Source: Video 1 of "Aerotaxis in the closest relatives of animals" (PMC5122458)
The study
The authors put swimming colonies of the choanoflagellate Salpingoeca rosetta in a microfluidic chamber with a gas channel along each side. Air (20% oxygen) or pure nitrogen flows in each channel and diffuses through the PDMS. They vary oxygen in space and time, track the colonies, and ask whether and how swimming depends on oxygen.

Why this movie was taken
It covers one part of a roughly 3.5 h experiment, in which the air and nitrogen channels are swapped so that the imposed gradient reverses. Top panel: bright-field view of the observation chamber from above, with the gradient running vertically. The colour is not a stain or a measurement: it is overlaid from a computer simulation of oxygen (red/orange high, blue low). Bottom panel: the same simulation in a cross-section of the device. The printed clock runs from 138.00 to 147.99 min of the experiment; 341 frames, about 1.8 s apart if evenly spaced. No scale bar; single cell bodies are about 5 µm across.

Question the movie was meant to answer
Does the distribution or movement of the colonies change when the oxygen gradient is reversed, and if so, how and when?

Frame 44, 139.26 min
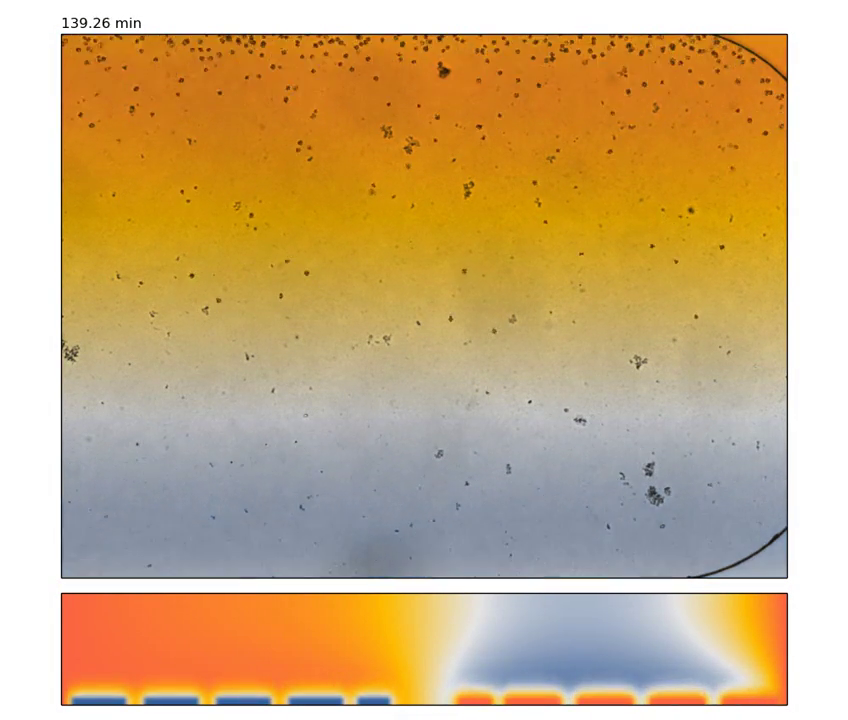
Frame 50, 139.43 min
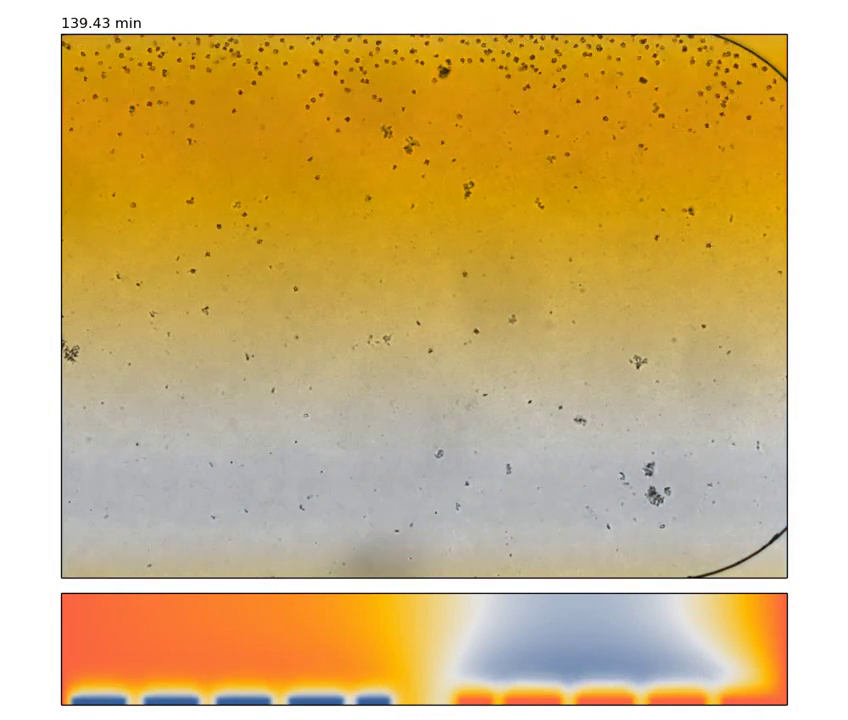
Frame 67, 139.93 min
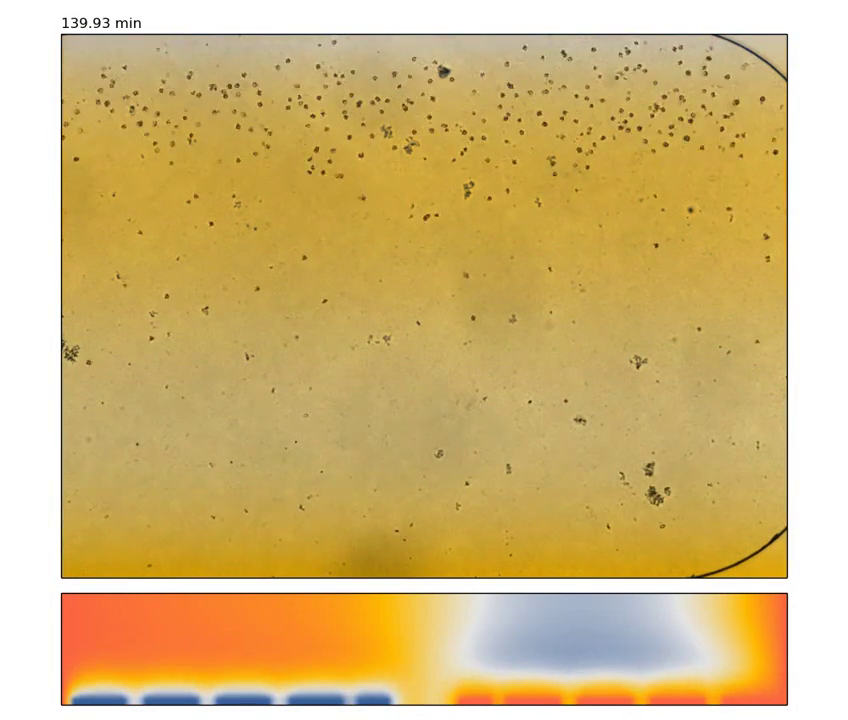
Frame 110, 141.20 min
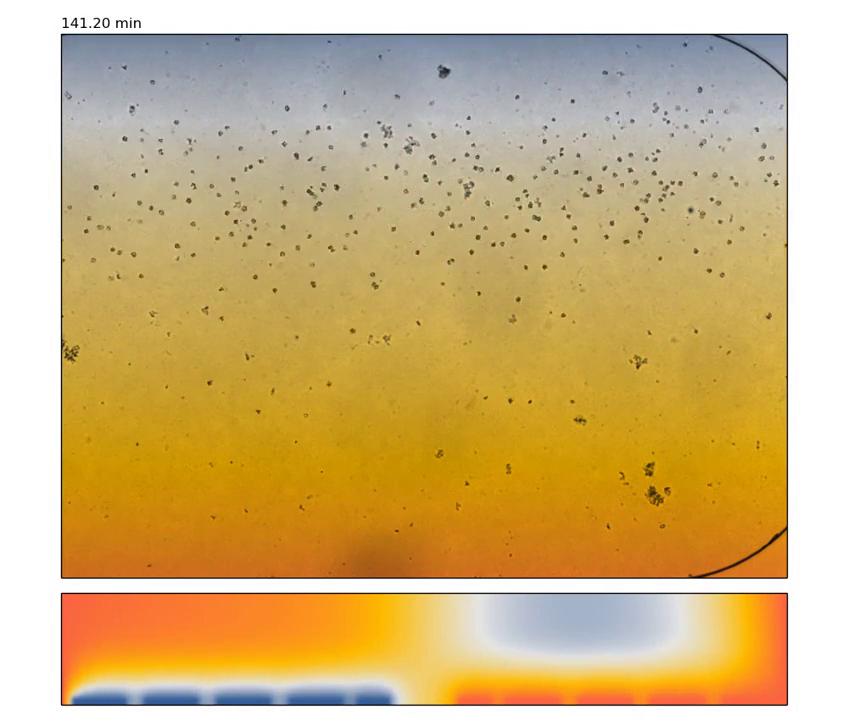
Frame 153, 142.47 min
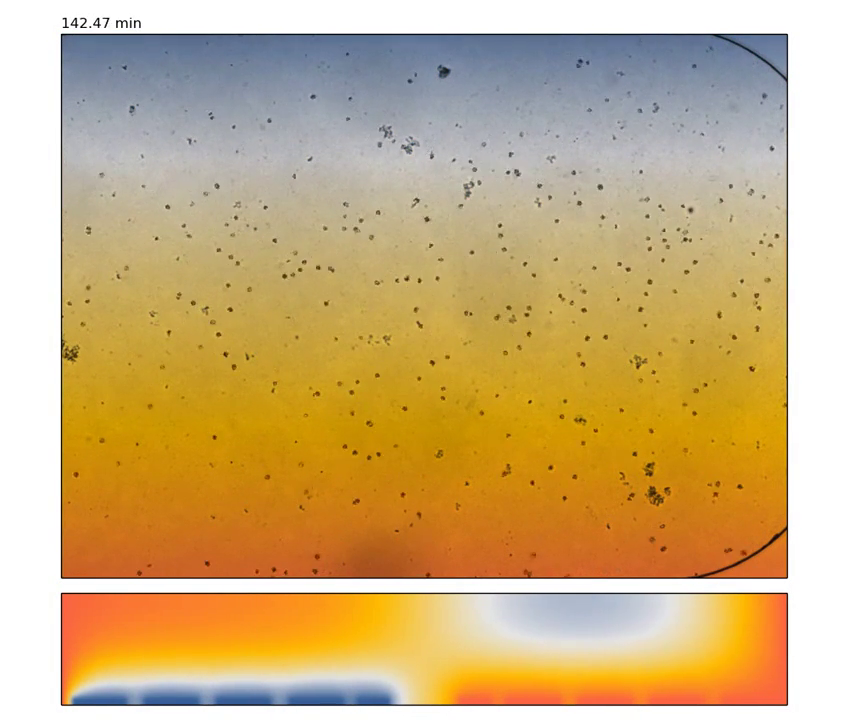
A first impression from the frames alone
The band keeps advancing through a time when simulated oxygen is almost flat. Frames: around frames 67-88 the overlay across most of the chamber has very little contrast, with a strong slope only near the two walls. Yet the band peak keeps moving inward and shows no clear stall. Inference: colonies may detect very shallow or relative gradients (fractional or logarithmic sensing would favour the low-oxygen trailing side), or a directional bias may outlast its cue, giving short memory. A simple response proportional to the absolute gradient would predict slowing here.

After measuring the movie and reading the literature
Colony band was not crossing flat oxygen
In one movie of choanoflagellate colonies after an oxygen reversal, the band that seemed to cross flat oxygen lies mostly on a local slope of the simulated oxygen, so its continued advance needs no memory or special sensitivity, though a delay of the real oxygen behind the simulation would weaken this conclusion.

First, the limits: oxygen in this experiment was simulated, never measured; only one reversal was available; and a gas delay cannot be told from a biological one.

When air and nitrogen are swapped, a band of choanoflagellate colonies leaves its old wall and crosses the chamber. The first reader noticed that it keeps going while the oxygen colouring looks nearly uniform, and proposed shallow-gradient detection or a short memory.

The advance is real: the band's median goes from row 79 at frame 67 to row 135 at frame 99. The chamber contrast is also small, about 1% oxygen across rows 100-400 at frames 67-78, against 6% before. But it is small because oxygen rises and then falls. Nitrogen entering at the old wall leaves an oxygen maximum that moves inward ahead of the band. In frames 67-88, 82% of mobile-colony steps lie on a clear rising slope and 17% in flat oxygen. The core slope then (4.7-5.1 %/mm) is close to that later in the crossing (4.8-5.3), whichever of four colour conversions is used. On that slope 263 of 382 tracks move inward. The paper's law, with no delay, predicts more drift than is measured, so no extra sensitivity is needed.

In the flattest zone only 13 of 30 tracks move inward, mean 0.10±0.53 µm/s. This is a small sample: widening the zone gives 1.43±0.54 (53 of 86). It also depends on timing. If real oxygen lags the simulation by about 19 s, the flat-zone drift becomes 2.20±0.79, no different from the slope. Such a delay fits the density best. So memory is not needed, but brief persistence is not excluded. Video 2 shows no measurable drift in its flattest strips.

'No slowdown' is inaccurate. The centroid slows from 3.1 to 2.3 µm/s by frames 88-110, then reaches 4.3-5.6. No fitted law reproduces this. Late gas, sorting of fast from slow colonies (the leading tracks in Fig 4 supplement 1b are long and straight), or falling oxygen confusing a temporal sensor (proposed for bacteria) might contribute; none is shown.

The interval does not separate relative from absolute sensing: the linear law fits slightly better, and the paper rests its logarithmic claim on nitrogen-only periods. Speeds and slopes carry about 20% scale uncertainty. The crossing, local field and model are already plotted in Figs 3, 4 and 6. What remains, a slow phase and a lag, is a weak lead.

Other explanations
1. Directional bias outlasting its cue: about 10% as a main cause. Against: 0.10±0.53 µm/s in the flattest zone (13 of 30 inward). For: 1.43±0.54 in the wider zone; 1.29±0.60 wrong-way drift beyond the maximum (39 tracks); better density fits with a ~20 s lag. A direct test, tracks entering the flat zone from the slope (12 of 12 inward, 11.07±1.21; 41 of 74 inward, 0.97±0.52 for the rest), is biased because entering the flat zone selects inward movers, so it is uninformative. Persistence of a few seconds is not excluded.
2. Late gas arrival, or a response lag, of about 20 s: a delay of one kind is likely, its cause untested (log fit 126828 to 125676, linear 126284 to 125164). A hardware delay is simpler (inference), but would make the field under the band flatter than shown.
3. Log sensing demonstrated here: cannot tell. The linear law fits slightly better, but frames are correlated and colonies are not identical. The low-oxygen trailing side drifts more slowly, opposite to the reader's expectation (1.52±0.37 at relative gradient 0.9-1.3, frames 110-196).
4. Falling oxygen masking the slope for a temporal sensor, for the slow phase: about 15%. Against: slowest core drift comes after the fastest oxygen fall (-0.0068/s at 58-67, -0.0022 and -0.0015/s at 88-110), and Video 2 drift fades while oxygen still rises.
5. Bulk flow or tracking error as the cause of the advance: under 5%; cross-chamber drift is mostly within error of zero and tracking-free centroids agree.

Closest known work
Nearest, opened: PMC5122458, the source: same crossing, log-sensing model with local instantaneous gradients. Left over here: a slow phase mid-crossing and a ~20 s lag, neither explained nor shown to be biological. PMC5516866 (opened at passages): Bacillus subtilis log-sensing aerotaxis with model-matched migration in a forming gradient; different organism, no reversal with a moving maximum. PMC12423644 (opened at passages): theory and simulation for bacteria; falling concentration makes a temporal sensor perceive a shallower slope and drift less; would cover the slow phase in principle. Abstracts only: PMC2851563 (E. coli drift in fields varying in space and time), PMC6555803 and PMC8664931 (directional memory in reversing cues).

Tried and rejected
Tracks underestimate speed (mean 9.2 against the paper's 16.5 µm/s) because frames are 1.76 s apart and link distance is capped, so centroids and density fits were used as tracking-free checks. Log against linear: inconclusive. An oxygen time-derivative term improved the log fit less than a lag (126413 against 125733, from 126777). The entered-from-slope memory test was discarded for selection bias. Leading-edge strip drift (to 10 µm/s) was not read as sensitivity because it includes spreading and selection of fast colonies.

